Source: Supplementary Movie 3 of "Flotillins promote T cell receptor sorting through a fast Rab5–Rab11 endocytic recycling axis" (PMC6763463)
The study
The authors use live imaging of Jurkat T cells (a human T cell line) to ask how internalised T cell receptor (TCR) is sorted and returned to the plasma membrane, and what the membrane-organising proteins flotillin-1 and -2 do in this.

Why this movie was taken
To watch TCRζ vesicles meet the plasma membrane by TIRF microscopy, which lights only a thin layer next to the glass. The cells are wild-type, on glass coated with activating antibodies (anti-CD3ε and anti-CD28), imaged about 5 to 30 min after activation. Plasma membrane signal was bleached for 2 s before imaging. Left: TCRζ-GFP alone (grey), frames 33 ms apart. Right: another cell with TCRζ-GFP (cyan) and flotillin-1 and -2 tagged with mCherry (magenta), frames 200 ms apart. Arrows were added by the authors at events they scored as fusion; the colour key is printed. Playback is 30 frames per second. No clock or scale bar is visible in the frames supplied.

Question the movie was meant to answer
Do TCRζ vesicles fuse with the plasma membrane, and is flotillin present on those that do?

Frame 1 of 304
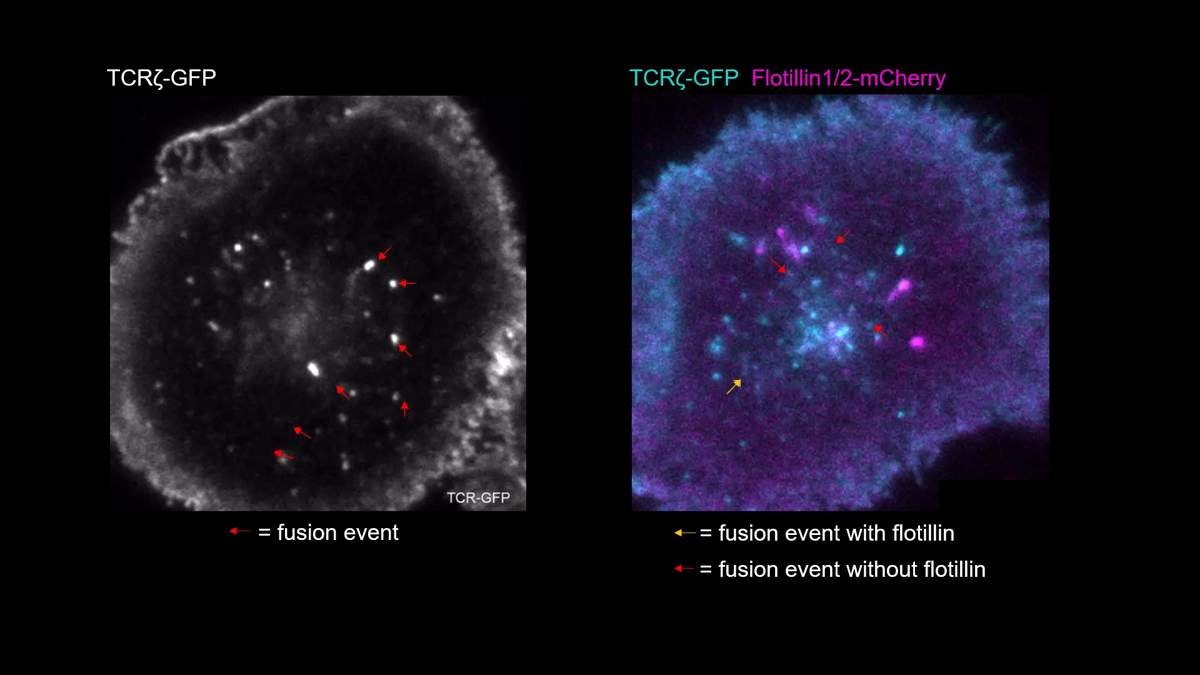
Both Jurkat cells have spread on activating antibody, forming a flattened stand-in for the immunological synapse. TCRζ, the signalling chain of the receptor complex, marks receptor both in the plasma membrane and in vesicles. From other work, engaged receptors are internalised, sorted through endosomes and partly returned by exocytosis, while flotillin-1 and -2 form membrane-associated assemblies at the plasma membrane and on endosomes.

The experiment asks whether TCRζ carriers deliver receptor to the membrane and whether flotillin travels on them. A fusing carrier should release its TCRζ sideways into the membrane as a brief, spreading flash; one that merely leaves the TIRF layer should fade without spreading.

For now, the cells hold a pool of TCRζ vesicles close to the contact membrane. In the left cell these stand out against an interior probably darkened by the bleach, inside a ruffled, receptor-bearing rim; one trails a curved extension, perhaps a tubule. In the right cell, TCRζ puncta gather centrally, where some flotillin overlaps them, probably in a recycling compartment, yet several bright flotillin structures carry little TCRζ. Several arrows point to spots with no bright vesicle, so they mark sites scored over the movie; a single frame cannot show fusion.

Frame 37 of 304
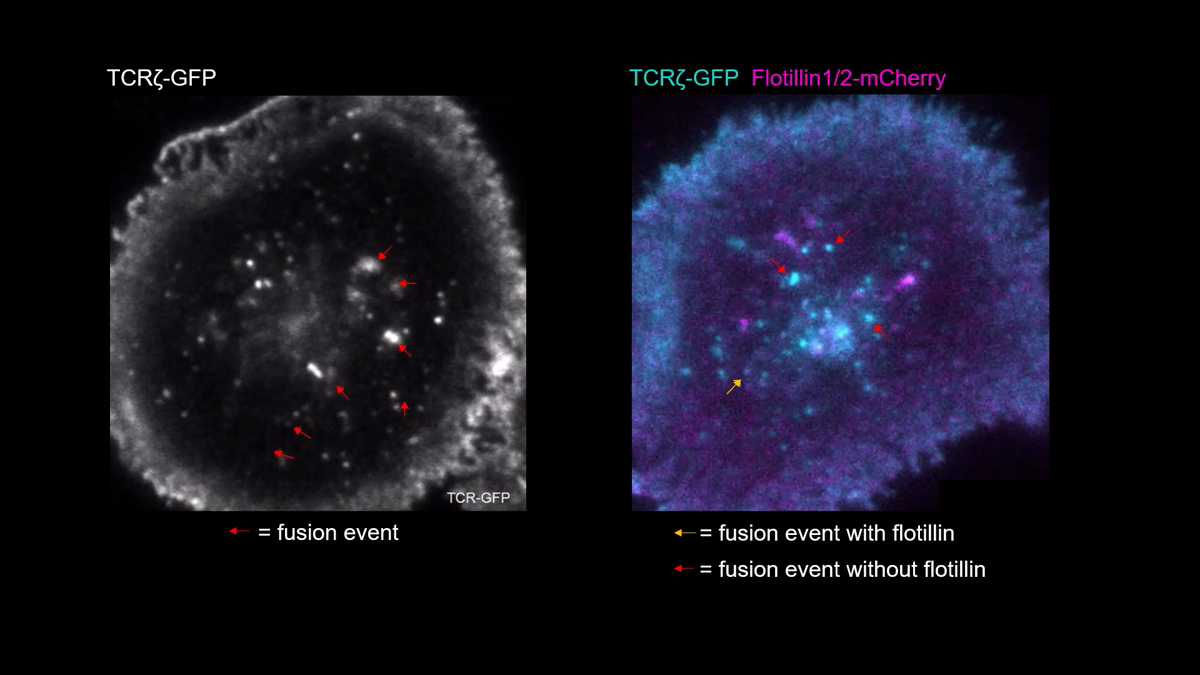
Both cells are already delivering TCRζ into the contact membrane. In the left cell, the vesicle at the second arrow from the top brightens by nearly half, gains a halo and loses its core within about 0.15 s. Its upper neighbour follows about 0.25 s later, nearly doubling in brightness before becoming a wide, dimmer cloud. By the end, the carrier at the third arrow has also flashed and gained a halo, though its core remains. A flash followed by sideways spread fits fusion, probably because the carrier's membrane flattens into the thin lit layer before receptor diffuses away; retreat from that layer would only dim it. The rod-shaped carrier nearer the centre stays compact, so proximity alone does not trigger release.

In the right cell, a TCRζ carrier beside the central cluster appears, sits bright for several seconds without visible flotillin, then swells abruptly and loses its core over about a second, leaving a faint patch. This is probably docking then fusion, although the cluster's own signal blurs the spread. Two more TCRζ carriers have just arrived at other arrows. One flotillin-rich structure vanishes while its neighbour persists, so it probably moved deeper rather than bleached.

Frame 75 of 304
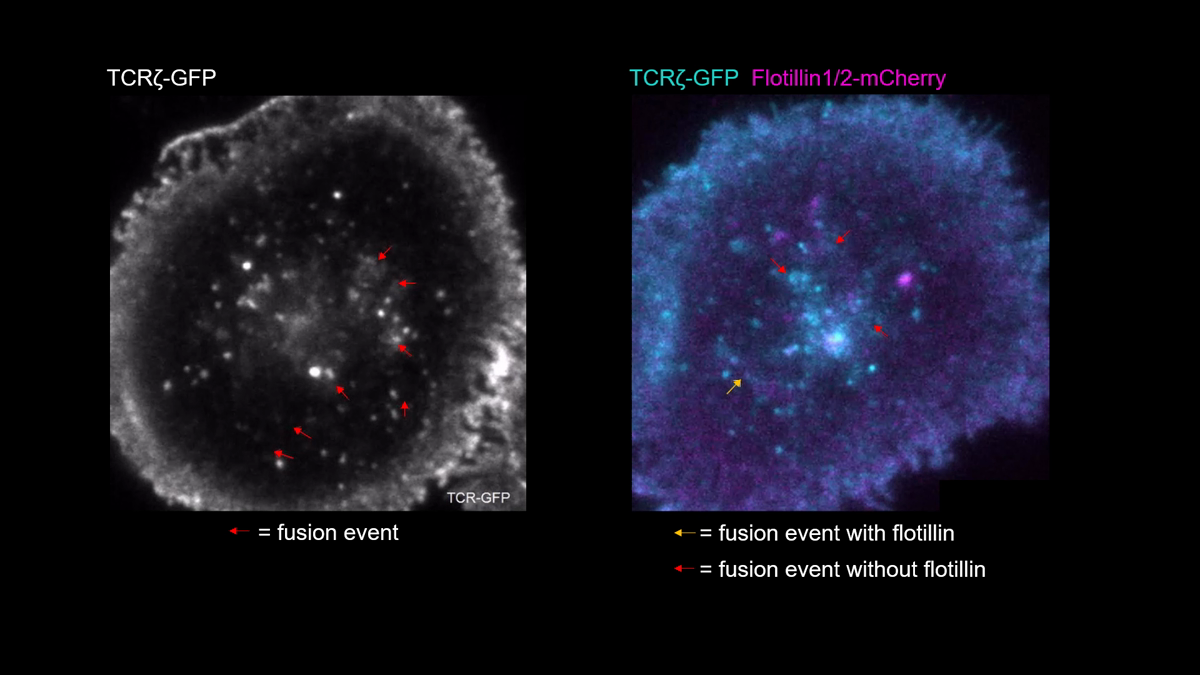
TCRζ carriers keep releasing receptor into the contact membrane, and the right cell now shows clear spread. Its carrier at the left-hand arrow stays bright while elongating and widening, then becomes a broad haze that fades over several seconds. Receptor diffusing sideways explains this better than retreat from the TIRF layer. The lingering patch suggests slow dispersal, perhaps because the coating antibody captures the delivered receptor. The upper carrier sits compact for about 4 s, then loses its core within roughly a second while the membrane around it brightens by about half. That also fits fusion, and the wait shows that docking time varies.

Neither carrier has visible flotillin. The brightest flotillin structure stays compact throughout, consistent with a separate compartment, and no clear event has occurred at the flotillin-positive site.

In the left cell, the carrier at the third arrow, which had already begun to spread, loses its core gradually over about 0.5 s and leaves a dim cloud that lasts beyond a second. This is slower than the vesicle at the second arrow, so carriers differ in how fast they empty. The nearby rod rounds up without releasing, through either retraction or reorientation.

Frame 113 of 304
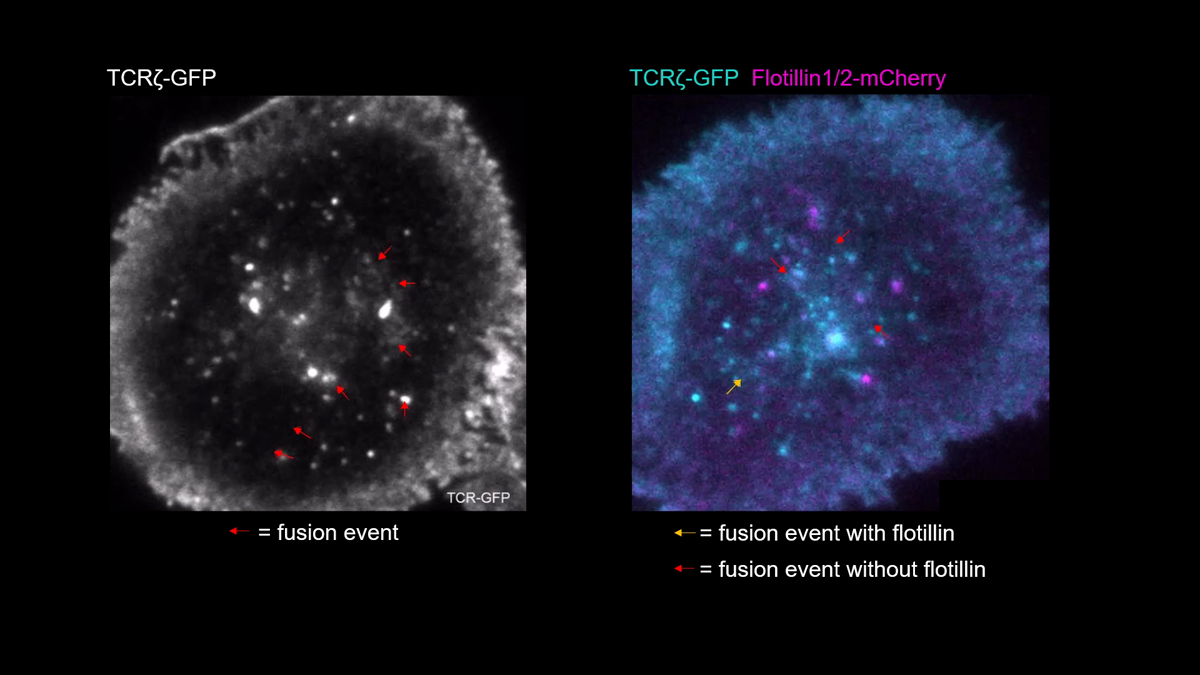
The right cell now brings a flotillin-bearing TCRζ carrier to the contact membrane, the first candidate for flotillin-positive delivery. At the flotillin-positive site, a compact vesicle carrying both proteins appears within a few tenths of a second and stays for about 4 s. Its flotillin then disappears within about 0.8 s, while TCRζ stays bright, elongates and gains a halo for nearly 2 s. Finally the TCRζ core drops within about 0.4 s, leaving a coreless haze wider than the original vesicle.

That spread fits fusion, with receptor dispersing in the membrane. The order is informative: flotillin is lost before receptor disperses, so it may have left the carrier first, or spread faster through an early opening and diluted below detection. Retreat of the whole vesicle fits poorly, because both proteins should dim together. Other TCRζ vesicles nearby add to the haze, so the reading remains probable.

Other flotillin structures with little TCRζ come and go, so flotillin also travels on carriers holding little receptor. A bright TCRζ carrier without visible flotillin remains compact for several seconds nearby.

In the left cell, two large carriers flanking the centre brighten and elongate within about a second, and another lights up at the lower right-hand arrow. They are probably moving closer to the membrane; none has yet spread.

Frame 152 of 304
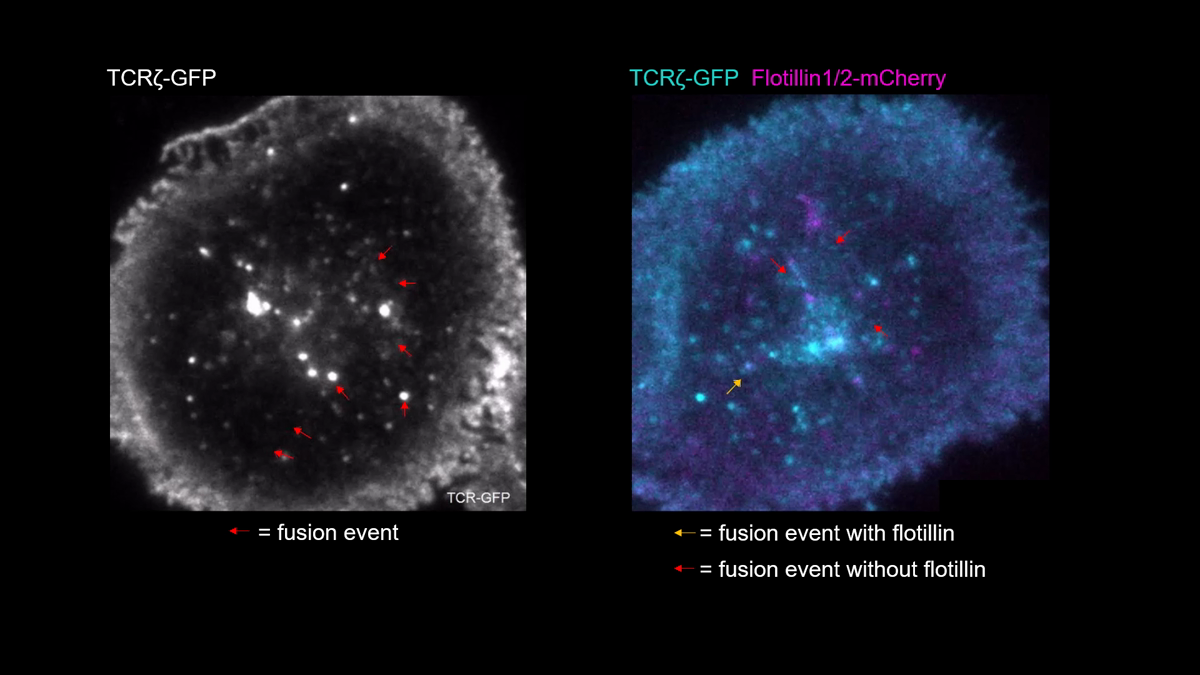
The cells are now mostly reshaping and moving their receptor-bearing endosomes; this interval contains no clear spreading release. In the right cell, over about 8 s, the central TCRζ compartment reaches out a lateral arm that gathers into a second bright focus, consistent with endosomes clustering or sorting. A flotillin-rich structure with little TCRζ travels outward past the left-hand arrow, away from the central compartment, and then is lost from the TIRF layer. By the end, a thin tubule carrying TCRζ and some flotillin runs from that arrow toward the cluster. It may be a sorting tubule, though two aligned vesicles could look similar.

At the right-hand arrow, TCRζ brightens abruptly then dims over 1–2 s without resolved spread, so fusion is uncertain. A new carrier with both proteins appears near the flotillin-positive site, still compact.

In the left cell, over only 1.3 s, the large left carrier becomes lobed beside a string of vesicles, and its counterpart rounds up without releasing. The lower right-hand carrier also stays compact, so bright approach alone does not mean delivery.

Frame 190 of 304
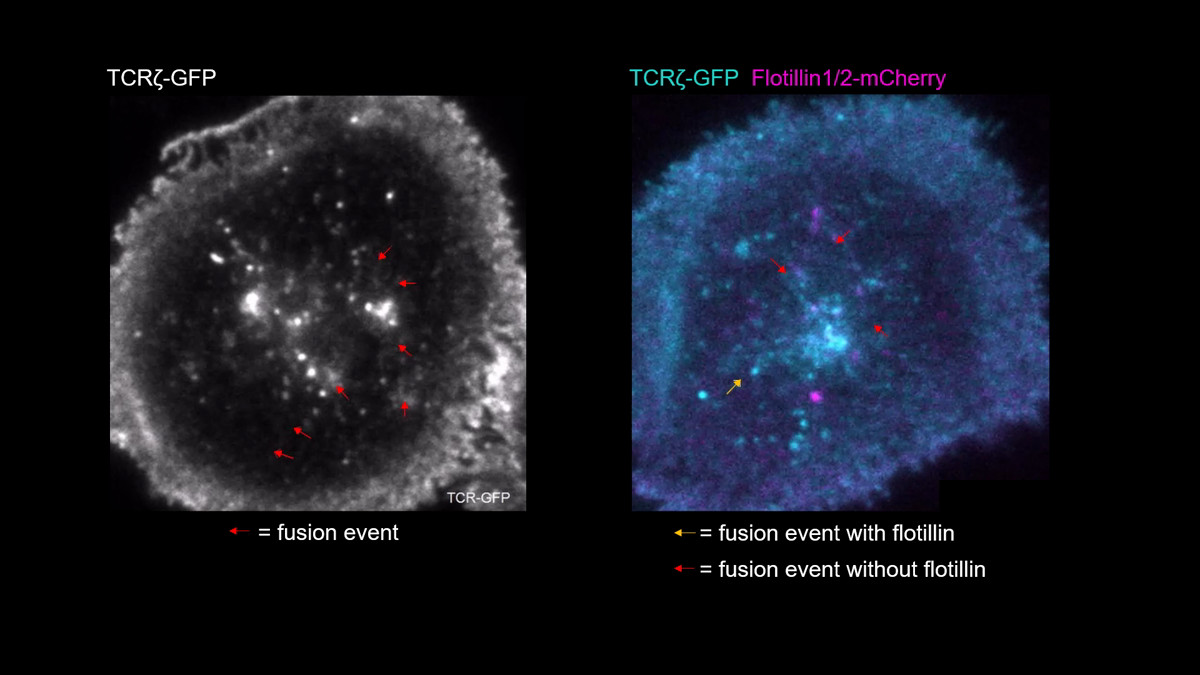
The left cell now delivers receptor from two carriers almost together. The vesicles at the two lower right-hand arrows flash within about 0.1 s of each other and gain broad TCRζ haloes. Each then loses its core over about 0.5 s, leaving a cloud that thins over the following half-second. Two compact vesicles beside them do not change, so a focus shift cannot explain the near-synchrony, and the sideways spread supports fusion of carriers that had been docked. Within another 0.1 s the large carrier above them starts to brighten. Over about 0.6 s its signal roughly doubles while it turns lobed and grows a wide halo, as a small vesicle moves in beside it. Its core is still bright, so this could be slow release, vesicle clustering, or both.

In the right cell, over about 7.6 s, the carrier with both proteins at the flotillin-positive site loses both within about 0.8 s without resolved spread, so fusion and retreat both remain possible. A TCRζ carrier with little flotillin later appears there. The candidate tubule shortens into flotillin-bearing foci, then dims, fitting retraction or separate vesicles. Below the central compartment, a flotillin-rich structure with little TCRζ arrives over about 1.5 s and persists, while TCRζ vesicles nearby form a line, perhaps along a microtubule.

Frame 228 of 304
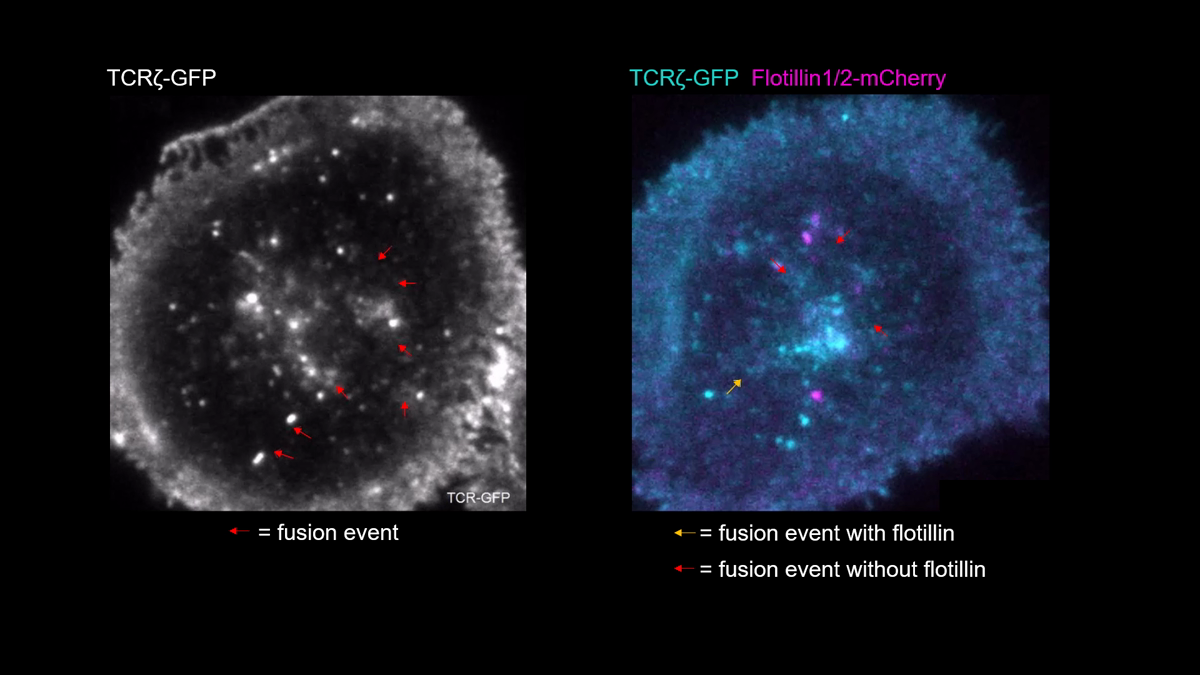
The left cell is restocking the contact membrane with carriers while its right-hand endosomal cluster probably empties into it. Over about 1.3 s, a large TCRζ carrier lights up within about 0.4 s at one of the two lowest arrows, and another follows at its neighbour within the last half-second. Both stay compact, so they are probably approaching or docked.

The right-hand cluster loses well over a third of its core brightness in about a second, yet leaves a TCRζ haze far wider than the original carrier. A lasting, spreading haze fits slow release into the membrane better than retreat, although the authors did not mark it; one compact vesicle stays at its edge. A rod-shaped carrier runs inward to the left cluster and becomes indistinguishable from it. Such fast, directed travel suggests a microtubule motor; it may have fused with an endosome or dipped deeper. A thin TCRζ tubule appears nearby.

The right cell's recording advances for only about 2.8 s before being held on one image. In that time the carrier with little flotillin at the flotillin-positive site loses its compact core, leaving only faint haze, so fusion is possible but unproven. A flotillin-rich structure arrives near the upper arrow within about 0.2 s, and an elongated one with some TCRζ appears at the left-hand arrow; how long either lasts cannot be told.

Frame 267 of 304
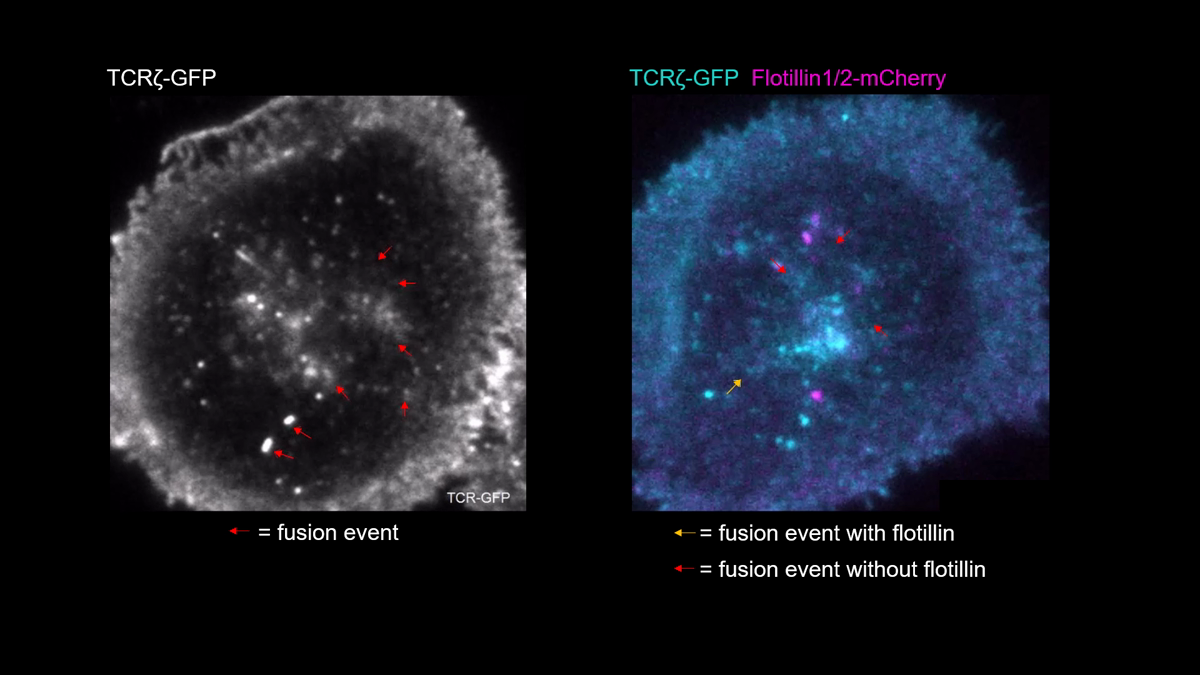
The left cell delivers one more load of receptor while holding its two largest carriers in reserve. Over about 1.3 s, the compact TCRζ vesicle beside the right-hand endosomal cluster persists at first, then loses its core within about 0.2 s as haze brightens around it and along the cluster's edge. The total TCRζ signal there barely changes during this step, so receptor has been redistributed rather than withdrawn from the TIRF layer. Fusion with sideways spread is therefore the better reading, even within the cluster's own haze.

The carriers at the two lowest arrows stay bright and compact while turning slightly, and the lower one shifts inward. They are probably tethered but not yet fused. Several small vesicles elsewhere vanish within 0.2 s without clear spread, while two appear near the lower periphery, so carriers keep exchanging with deeper cytoplasm. Near the left cluster, the thin TCRζ tubule brightens along a nearly straight path without clearly lengthening, then its inner half fades. Receptor probably shifted within it, or that half dipped deeper.

The right cell's recording appears held on one image, so its unchanged flotillin and TCRζ say nothing about stability.

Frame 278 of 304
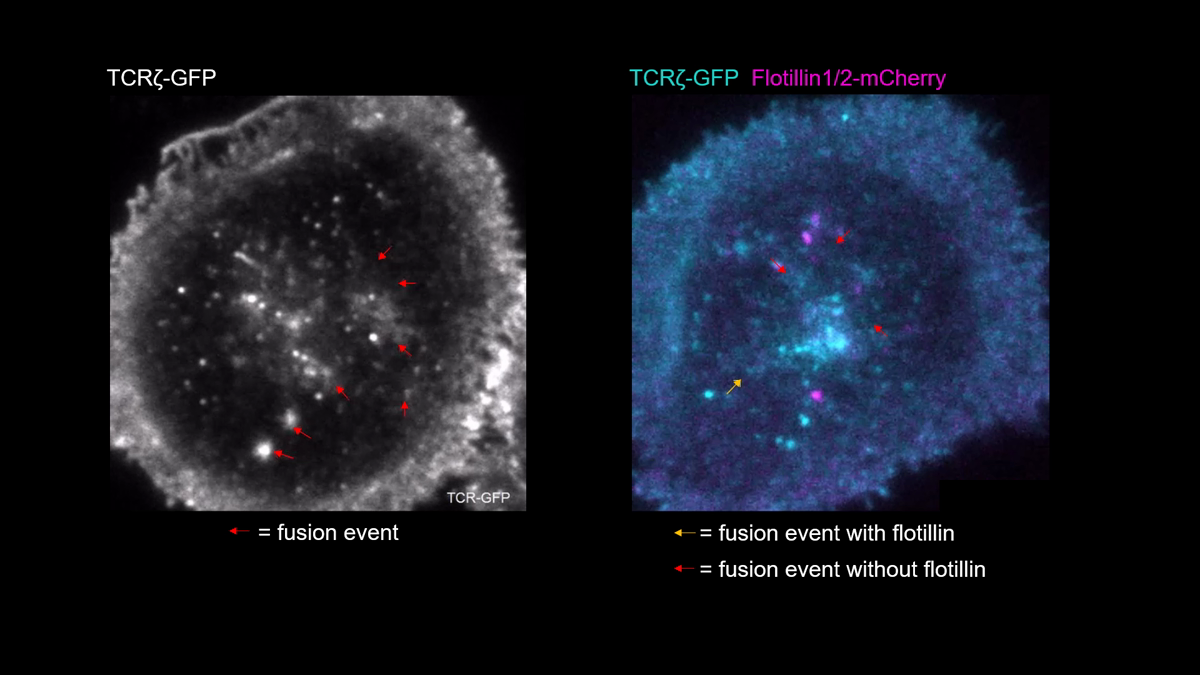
The left cell is now unloading the pair of large carriers it had been holding at the membrane. The lower carrier rounds up from its elongated shape first and the upper one follows within about 0.05 s, probably by shortening or turning end-on to the membrane. Both then brighten and gain haloes in the same image, so their fusion pores probably open within about 0.07 s of each other. Over the next 0.2–0.25 s the upper one loses its compact core and becomes a dim, irregular TCRζ haze, consistent with receptor diffusing sideways. Its neighbour keeps widening with a bright core, so it has begun releasing but not emptied. The two start together and empty at different rates. A shared local trigger could time the start, while pore size or cargo load sets the rate; chance coincidence also remains possible.

New supply arrives meanwhile: a vesicle lights up within about 0.1 s beside the right-hand endosomal cluster and remains compact, so this is approach or docking only. A smaller vesicle near the releasing pair appears and disappears within 0.3 s without spread, more like a brief visit.

The right cell's recording is still held, so flotillin's role in these releases remains untested.

